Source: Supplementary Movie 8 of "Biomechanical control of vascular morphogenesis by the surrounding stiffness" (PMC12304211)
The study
The authors grow human umbilical vein endothelial cells (HUVECs) in a microfluidic device, where they sprout into a fibrin-collagen gel as branches that can form a lumen. They study how branch elongation, lumen development and the mechanical surroundings relate to one another.

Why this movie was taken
It is part of a physical intervention on branches made of endothelial cells without added pericytes. After a period without added pressure, extra hydrostatic pressure (about 40 Pa) from culture medium is loaded into the inside of the branches, held for about 3 h, then released. The movie is a single panel of transmitted-light (differential interference contrast) images without a fluorescent marker. The red line is most likely the track of the tip endothelial cell, followed by its nucleus, as in the matching figure. The printed clock runs from -185 to 355 min, apparently with loading near 0, and the frame count suggests 5 min steps. A label gives the pressure state ("No pres." in the first frame, "Release" in the last). No scale bar is visible in those two frames.

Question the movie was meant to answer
How do the tip cell and the branch behave before, during and after the added internal pressure?

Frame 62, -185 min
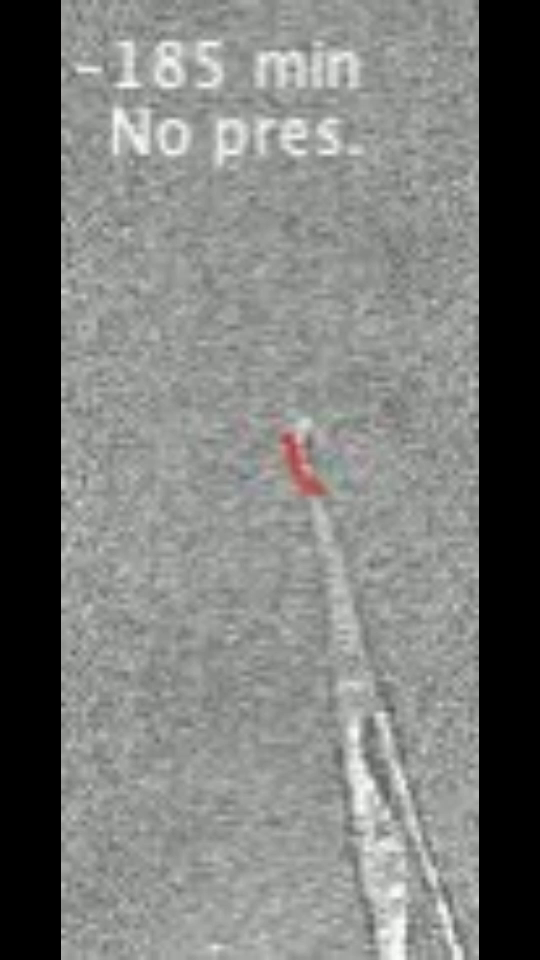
An endothelial branch is invading a fibrin-collagen gel, led by a tip cell and connected to its parent cells through the stalk behind it. In sprouting vessels generally, the tip cell extends protrusions, grips and locally degrades the matrix, and pulls forward, while following cells migrate and rearrange to lengthen the stalk and open a lumen. Medium in a lumen pushes outward on the endothelial wall, which resists through its actomyosin cortex, its junctions and the surrounding gel. No pericytes are present to brace this wall. Adding about 40 Pa inside the branch will test whether that load changes branch width and tip-cell advance, and whether any change reverses on release.

Here, about 3 h before loading, the branch is in its unpressurised baseline state. It tapers from a thicker, textured base, probably containing several cells, to a slender front where the tip cell is marked by a short track. That track suggests some earlier movement, but one frame cannot give speed or persistence. Near the base, a thin strand runs beside the thicker part with a narrow gap between them. This could be a neighbouring cell or side branch, or the far wall of a lumen; without a membrane or lumen marker, I cannot tell how far any lumen reaches toward the tip.

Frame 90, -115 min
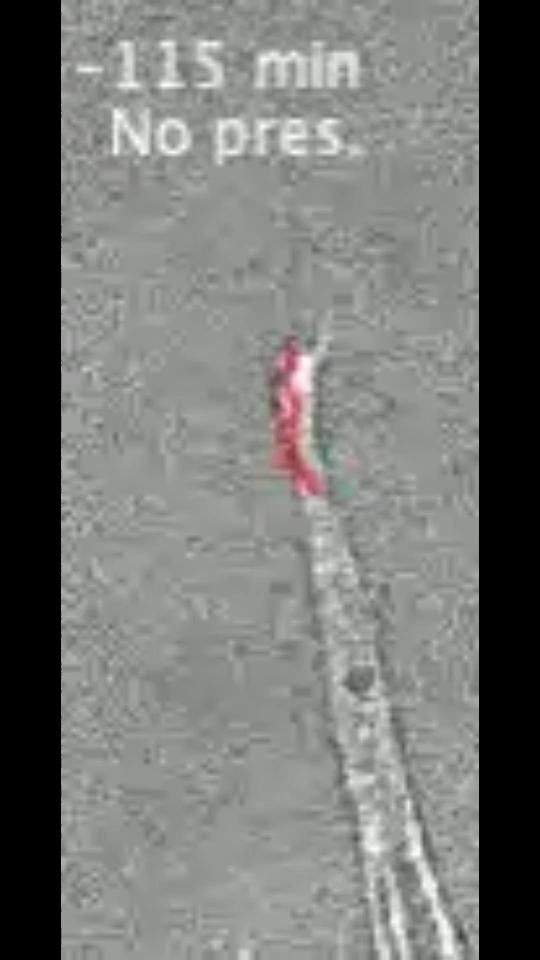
The tip cell keeps invading without added pressure, and following cells move up behind it, so the branch lengthens and its front half about doubles in width. The tip cell's track more than doubles in length, with forward gain in every interval: smallest between about -155 and -140 min, largest by -125 min. Because the track is redrawn only about every 15 min, shorter stalls cannot be read from it. Steady pulling with some variation in speed fits repeated protrusion, grip and traction, and a thin protrusion now reaches beyond the tip cell body.

In the stalk, textured material, probably a follower cell body, fills the gap beside the thin strand. It pinches off a dark pocket that shortens, rounds up and travels toward the tip. The strand therefore looks more like one wall of this branch than a separate neighbour. The pocket could be trapped fluid, a small luminal space or a large vacuole. A gap reopens near the base, so that space appears unstable.

Some widening is thus already under way at baseline, and must be discounted when judging the effect of pressure.

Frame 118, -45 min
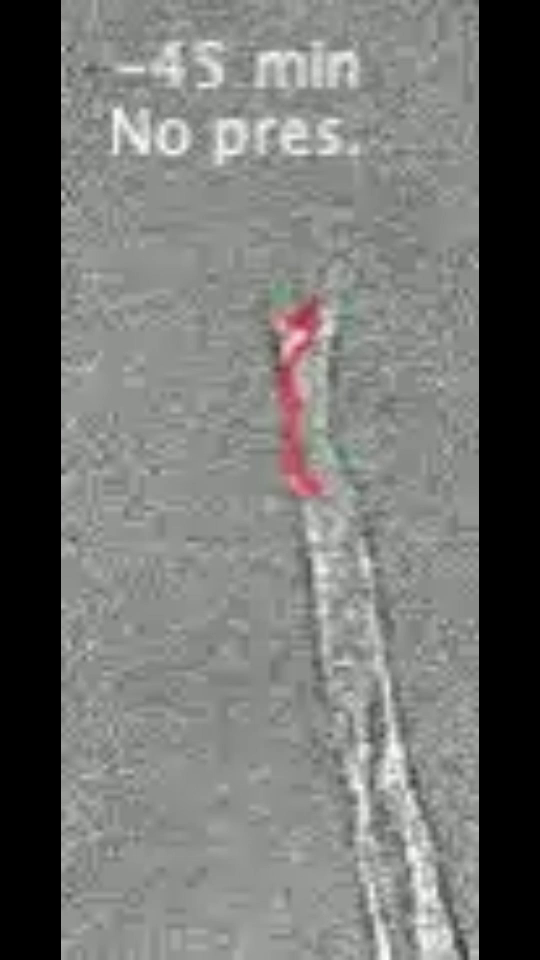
The tip cell pauses, then resumes its advance, still without added pressure. Its track gains a little by -110 min, then makes no forward progress until about -80 min, although a thin protrusion keeps changing at the front. It moves forward again by -65 min and kinks sideways by about -50 min. This fits a cell probing the matrix before regaining grip, though the sideways step may be the nucleus shifting within the cell or a tracking error. The branch just behind the tip cell widens by about 40% over the interval, probably as follower-cell material moves up, so the stalk keeps filling out even while its leader rests.

In the stalk, the rounded pocket shrinks as it travels tipward and is no longer distinct by about -95 min. It may have emptied, fused with another space or left focus. Meanwhile, the gap near the base extends tipward in fits and starts, becoming a clear slit between two walls by -60 to -45 min. A bulge on one wall, probably a follower cell body, narrows it. An advancing lumen is plausible, but a cleft between separating cells would look similar. Either way, this opening began before loading.

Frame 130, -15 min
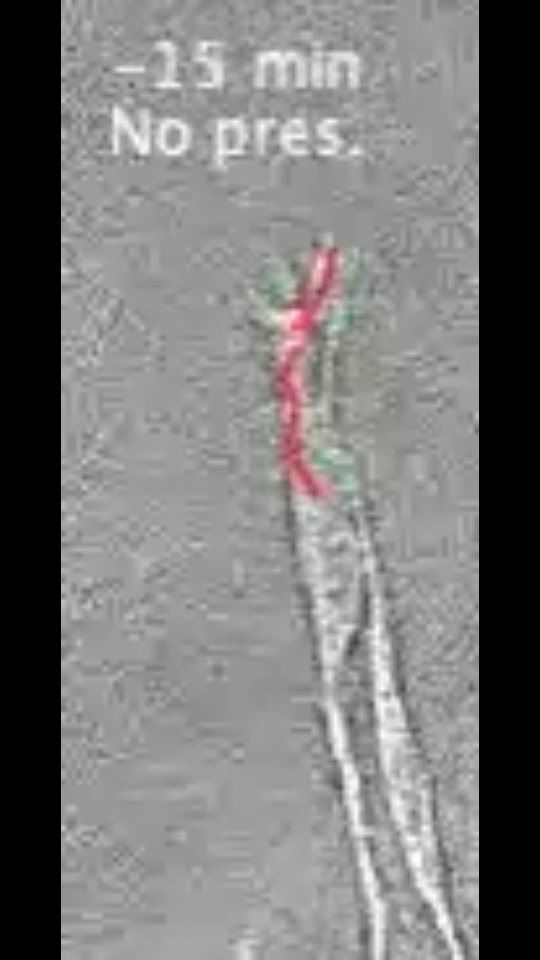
Before any load, the branch widens and opens further inside while its tip cell advances. The slit between the stalk walls extends tipward through textured material, probably follower cells. Around -35 to -30 min the bulge on one wall nearly bridges it, but the passage is clear again by -25 min and its front soon reaches closer to the tip cell. The middle of the stalk grows about a third wider over this half hour, while the base changes little, and the bulge flattens into a longer, smoother wall. Wall cells are therefore pushing back the gel as well as spreading along it, probably with fluid filling the space between them. This favours a lumen forming, though a cleft between separating cells is not excluded.

The tip cell moves forward in both track updates, by -35 and by -20 min, at a pace somewhat above its earlier average. Because its track continues along the earlier kink, that kink now looks like a real turn rather than a tracking error. Pressure will therefore act on a branch already advancing, widening and opening.

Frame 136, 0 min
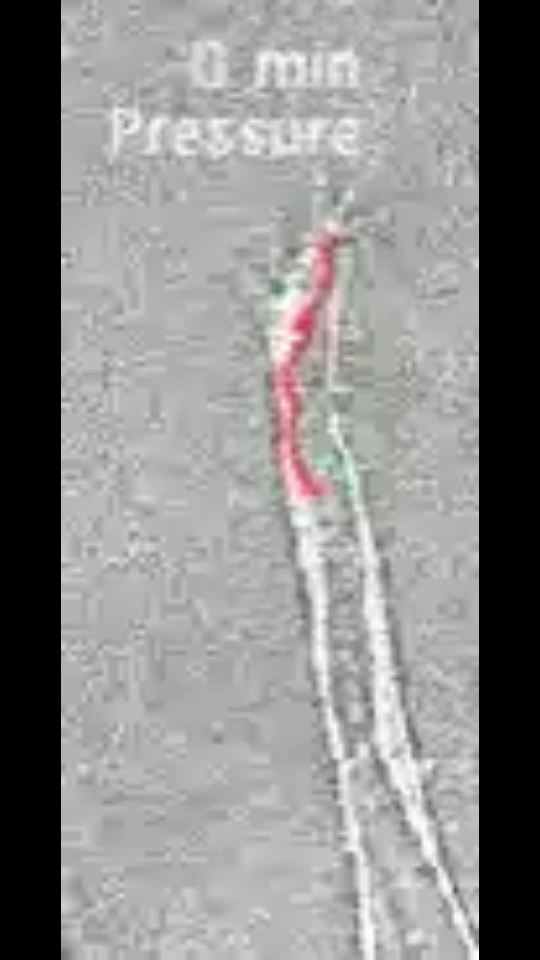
The branch appears to inflate from within as pressure is loaded: within one 5 min step, far faster than its baseline opening, the stalk walls become thinner and smoother and bound a nearly continuous space. Just before, the lumen was narrowing again. The follower-cell bulge swelled inward by -10 min and almost touched the opposite wall through -5 min, so the earlier flattening was only temporary.

At 0 min that bulge is pressed back, and the two walls can be followed up to the older part of the tip-cell track, where textured cell material had filled the gap. The base becomes about a fifth wider, but the outer width of the middle stalk hardly changes. Medium therefore probably gains room mainly by squeezing the wall cells thin and reopening the constriction, and pushes the gel outward only near the base. This favours a connected lumen over a mere cleft, although some material still crosses it, and a simultaneous contrast or focus change could exaggerate the opening.

The tip cell's track advances only slightly, by -5 min and so before loading. No pressure effect on migration can be judged yet.

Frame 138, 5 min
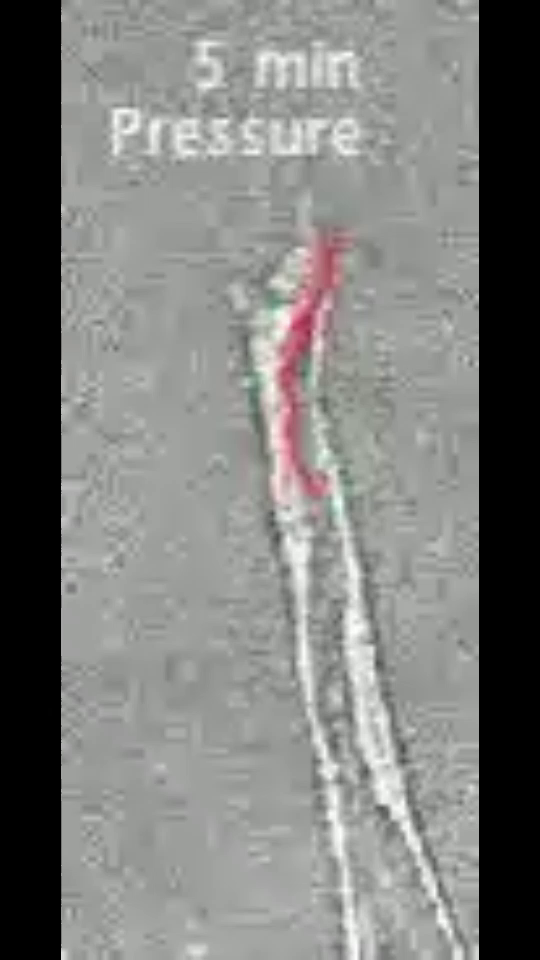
The inflated branch seems to hold its new calibre rather than keep widening. The stalk walls stay about as far apart as at 0 min, which fits a fast, largely elastic stretch that is soon balanced by wall tension and the surrounding gel, though one 5 min step cannot exclude slower creep. Some of the material that crossed the space beside the follower-cell bulge is now less distinct, so the passage looks slightly clearer. The bulge itself persists as a thick, elongated stretch of wall, probably a cell body that the pressure has not flattened completely.

Both walls and the front shift sideways together by about a fifth of the branch's width, leaving much of the tip-cell body beside its earlier track. Because the whole branch moves while its width barely changes, this is probably gel displacement or stage drift during loading rather than cell migration. The track has no new tip-cell position since -5 min, so any migratory response to pressure remains unresolved.

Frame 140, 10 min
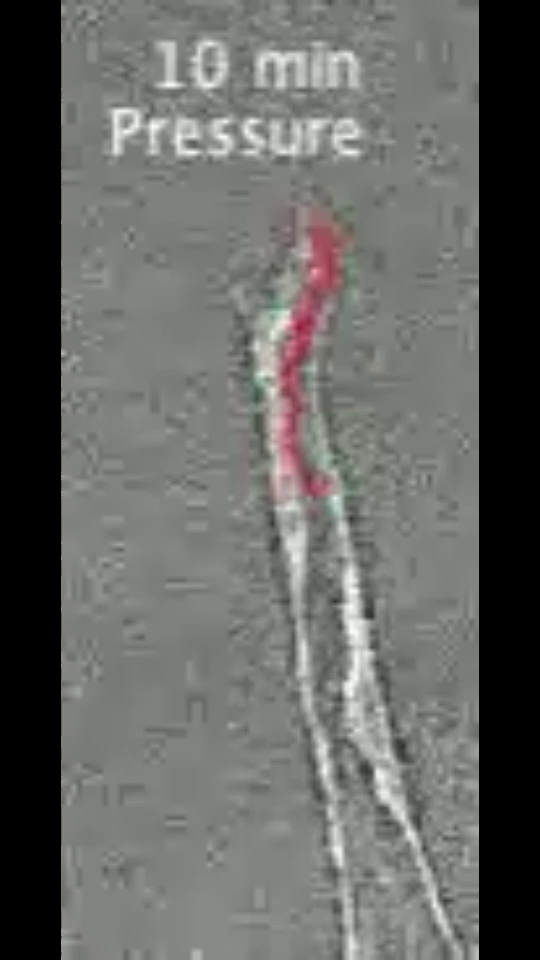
The branch keeps its inflated calibre while the cells in its wall change shape. The outer walls stay about as far apart as at 5 min, so 10 min of pressure has produced no obvious further widening, which supports a quick stretch balanced by the wall and gel. The follower-cell bulge, a long smooth thickening at 5 min, now projects into the lumen as a shorter, angular shoulder, with thinner wall on its tipward side. Because the outer wall here hardly moves, the cell body is probably gathering inward, by contraction or migration along the wall, even against the pressure. The lumen beside it remains open, and the material inside looks fainter, although the darker image makes clearing uncertain.

The tip cell's track reaches further forward than at its last update 15 min earlier, into the place where a faint protrusion lay at 5 min. Some of that gain may predate loading, so it shows only that the cell had not been pushed back by now. Its size is similar to baseline steps and is no evidence of a response.

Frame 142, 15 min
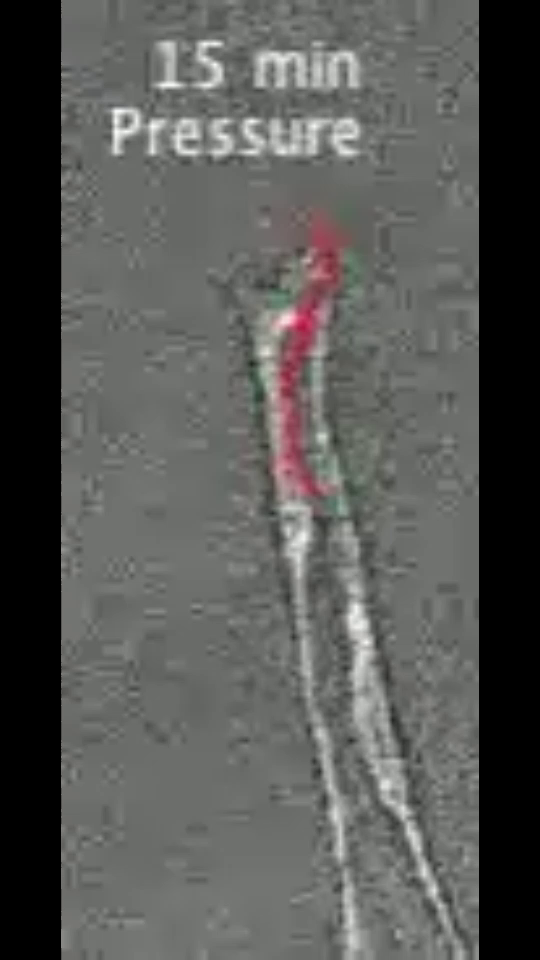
The follower cell in the stalk wall relaxes back along the wall under continued pressure. The angular shoulder it pushed into the lumen at 10 min becomes a longer, smoother spindle, with its thick part now reaching further toward the base, so the passage beside it is slightly wider. The inward gathering seen at 10 min was therefore brief. Pressure may be flattening the cell, or the cell may be shifting its own body along the wall; similar bulging and flattening occurred before loading, so pressure need not be the cause.

The outer walls keep their spacing, again favouring a load balanced by wall tension and gel rather than ongoing creep. Beside the older track, the wall opposite the thicker cell material looks more distinct, which might mean the lumen is extending tipward, but the track hides much of this region.

The track gives no new tip-cell position at this step. The fine protrusions that reached ahead of the tip cell at 0 min are no longer distinct, so its leading edge may already be withdrawing, although the image has also darkened. Dark, irregular texture beside the front may be a side protrusion probing the gel.

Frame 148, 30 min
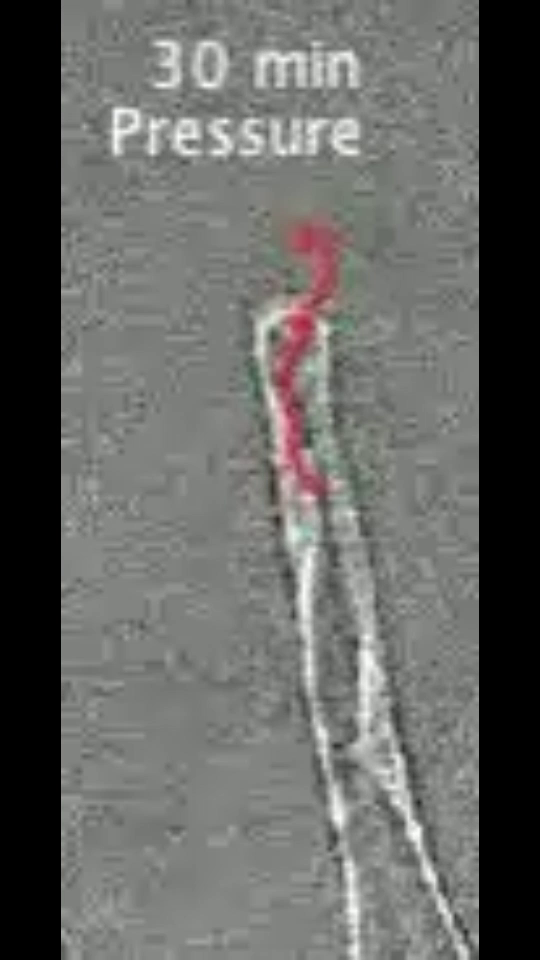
The follower cell reaches back into the lumen under sustained pressure. Its smooth spindle forms an inward shoulder at its base-side end by 20 min, broadens by 25 min, and by 30 min becomes a triangular projection that nearly touches the opposite wall. The outer walls keep their spacing, so the cell itself is changing shape, probably through actomyosin contraction or protrusion as its body shifts toward the base. About 40 Pa therefore does not hold it flat, and the passage narrows locally even though the branch stays inflated.

At the front, the irregular side texture briefly forms a rounded protrusion at 20 min, then recedes, leaving a blunt, smooth-edged cap joining both walls. This may be a blind lumen end or a withdrawn leading edge, though focus could contribute. The tip cell's track hooks sideways beyond the cap with almost no forward gain. The nucleus may be turning in a faint, out-of-focus cell body, or the track may no longer match the visible front, so retraction and stalled migration cannot yet be separated.

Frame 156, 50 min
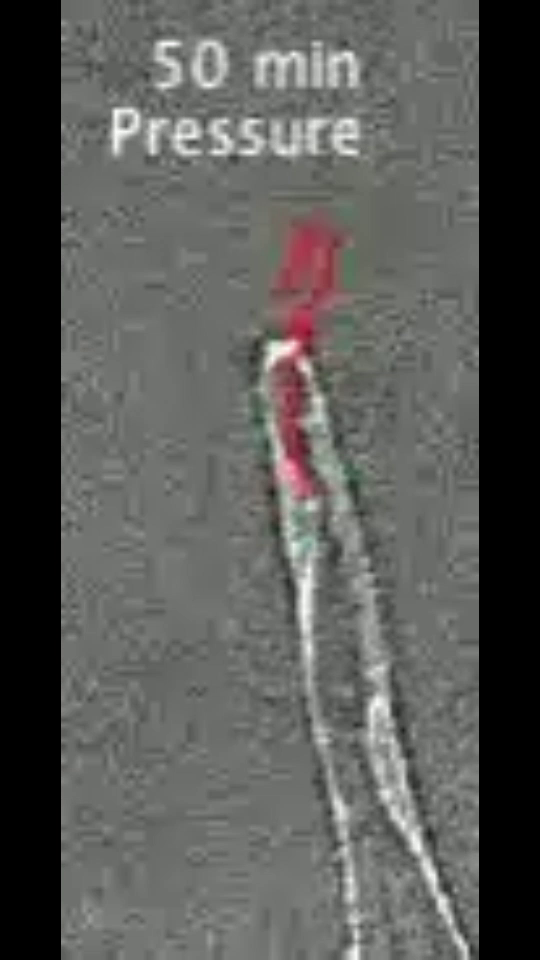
The tip cell now appears to reverse and withdraw toward the stalk under sustained pressure. Its track turns back by 40 min and returns nearly to the visible cap by 50 min, while the cap itself retreats and narrows, mostly after 40 min. Both moving back favours real retraction over the simple stall I left open at 30 min. The cell has probably lost grip at its front, so actomyosin tension and the stretched stalk draw it back. No comparable reversal occurred at baseline, so pressure could contribute, but a spontaneous retraction in one branch cannot be excluded.

In the stalk, the follower cell withdraws its triangular projection by 35 min and settles into a smooth spindle whose thick part lies further toward the base, reopening the passage. This suggests the projection was a transient reach during migration along the wall. The stalk walls largely keep their spacing, so the front retreats without obvious collapse of the inflated lumen behind it.

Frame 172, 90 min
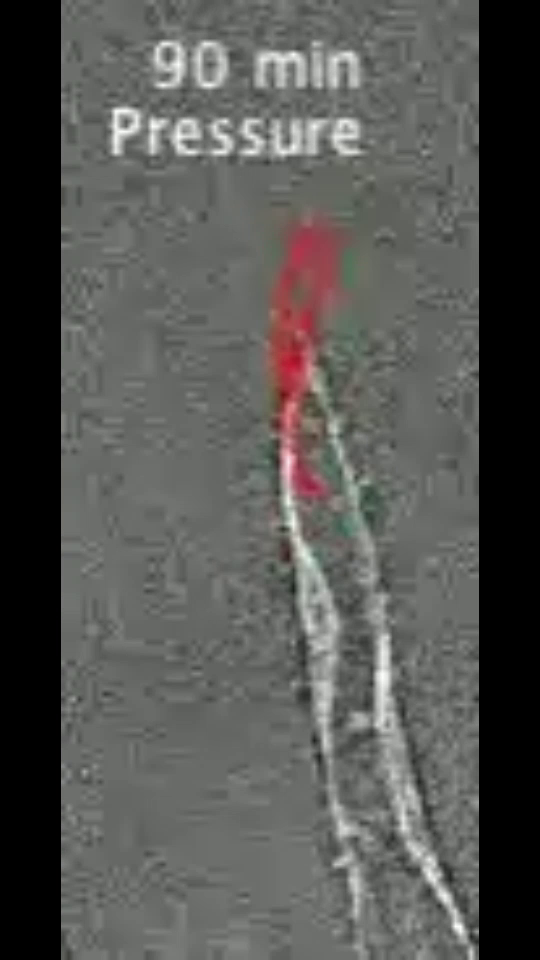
The front keeps withdrawing under sustained pressure, then stretches into a thin, pointed end. The blunt cap retreats until about 75 to 80 min, while the tip cell's track backtracks toward the stalk, supporting retraction. By 90 min slender walls converge beyond the cap's last position, joined by faint material that began appearing there around 75 min. This could be a renewed protrusion or remnants of the withdrawn front, so recovery is unproven.

A thick cell body in one wall also shifts toward the base, leaving thin wall behind it and a wider space near the tip. Cell migration thus seems to redistribute the lumen while the base keeps its width.

Deeper in the stalk, cells send strands across the lumen. One spans it by 60 min and is gone by 70; another crosses at 75 to 80 min, leaving mostly stubs by 90. These are probably contractile protrusions or stretched cell contacts, and show that the pressurised lumen can still be bridged briefly.

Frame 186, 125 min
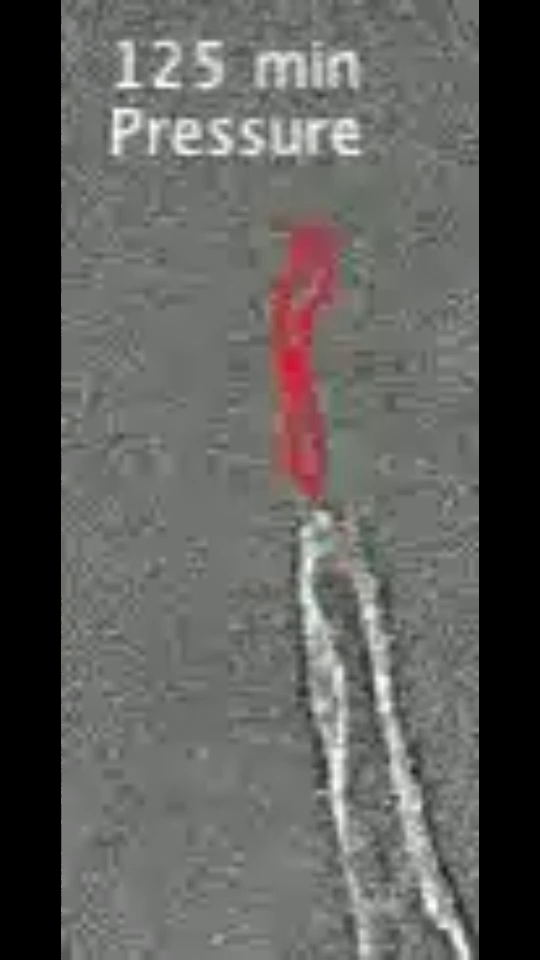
The branch front keeps retracting under sustained pressure. The pointed end seen at 90 min is lost by 95 min, so it was not a recovery. The front then nearly pauses at 105 to 110 min, and retreats again by 125 min. This stepwise loss fits adhesions releasing from the gel while actomyosin tension draws the cell back. The tip cell's track doubles back over its earlier path, with new stretches by 100 and by 115 min that stay close to the visible front. The nucleus is therefore probably being carried back together with the shrinking front, rather than left behind.

The lumen now ends in a clear blind cap. Its thin arch at 120 min thickens by 125 min, probably as withdrawn cell material gathers there. The thick cell body in one wall slides somewhat further toward the base, while the stalk walls roughly keep their spacing. The branch is therefore shortening without deflating, which argues against pressure loss, but pressure as the cause of retraction remains unproven.

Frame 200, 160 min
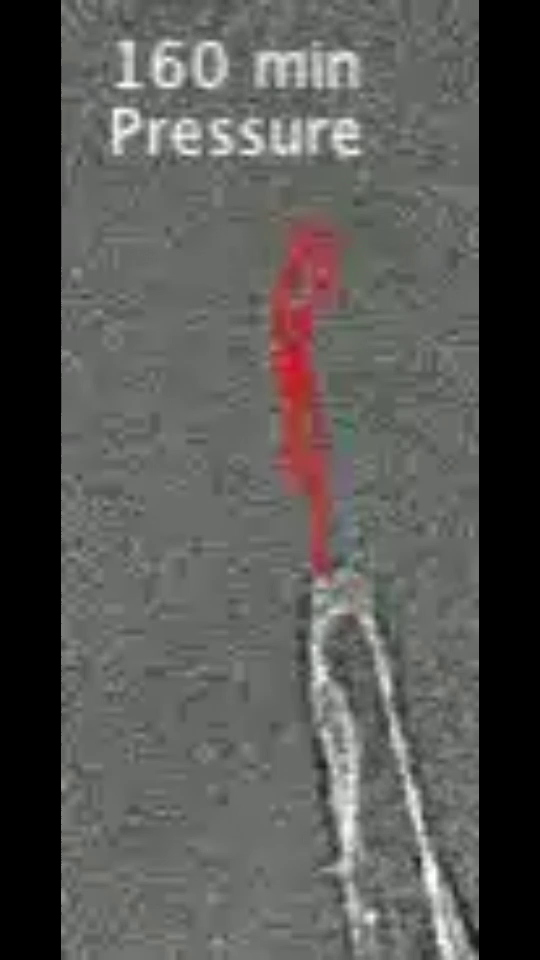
The tip cell keeps withdrawing under sustained pressure, and its nucleus retreats with it. The track passes the place where it began at -185 min by 130 min, gains little by 145 min, then moves further toward the stalk by 160 min. The tip cell has therefore lost more ground than it won during the whole unpressurised period. The lumen's blind end follows the same rhythm: it barely moves until about 140 min, then withdraws again, keeping a textured plug of cell material, probably the gathered tip cell body, ahead of a smooth arch. This shared slowing and restart suggests that tip cell and lumen end are drawn back as one unit, probably by actomyosin tension as adhesions fail.

The thick cell body in one wall slides further toward the base, but by 160 min the retreating cap is closing in on it. The opposite wall swells briefly at 130 min, then becomes thin and smooth as its material presumably spreads or moves baseward. The walls roughly keep their spacing, so retraction still shortens the lumen without deflating it.

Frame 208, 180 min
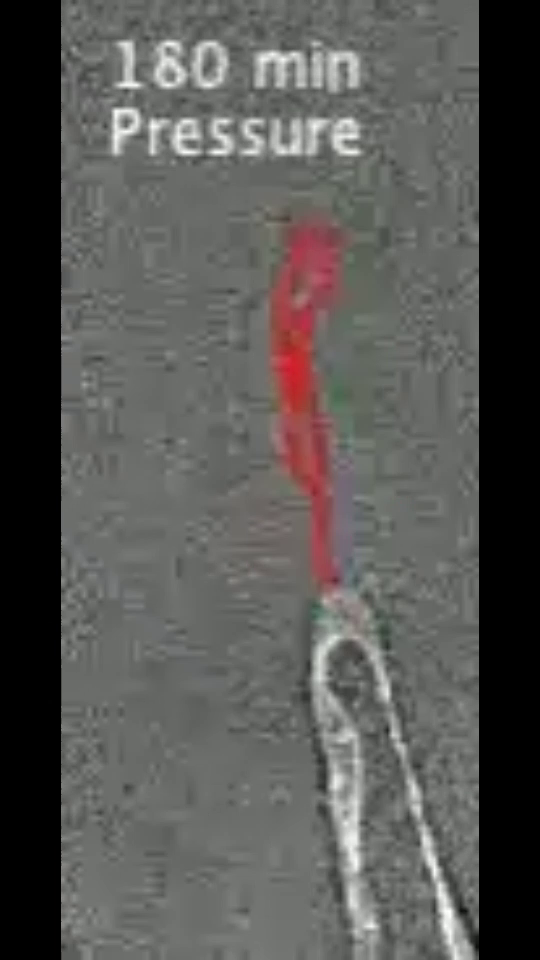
The tip cell and lumen end keep retracting at a slow, fairly steady pace, still with pressure on as the planned 3 h hold ends. The blind cap withdraws somewhat further than the nuclear track, so the textured plug between them lengthens and tapers by 180 min. The tip cell is probably being drawn out slightly as the lumen pulls back beneath it, which refines the simple joint retreat I suggested at 160 min.

The thick cell in one wall also shifts toward the base, and its tipward end sharpens into a shoulder by about 170 min. The wall between it and the cap thins, leaving a rounder pocket at the lumen's end. Moving ahead of the cap, this cell avoids being overtaken, perhaps by migrating baseward or because the shortening wall carries it. Deeper in the stalk, a short stub reaches into the lumen around 170 min and withdraws. The lumen remains open, so retraction clearly precedes release.

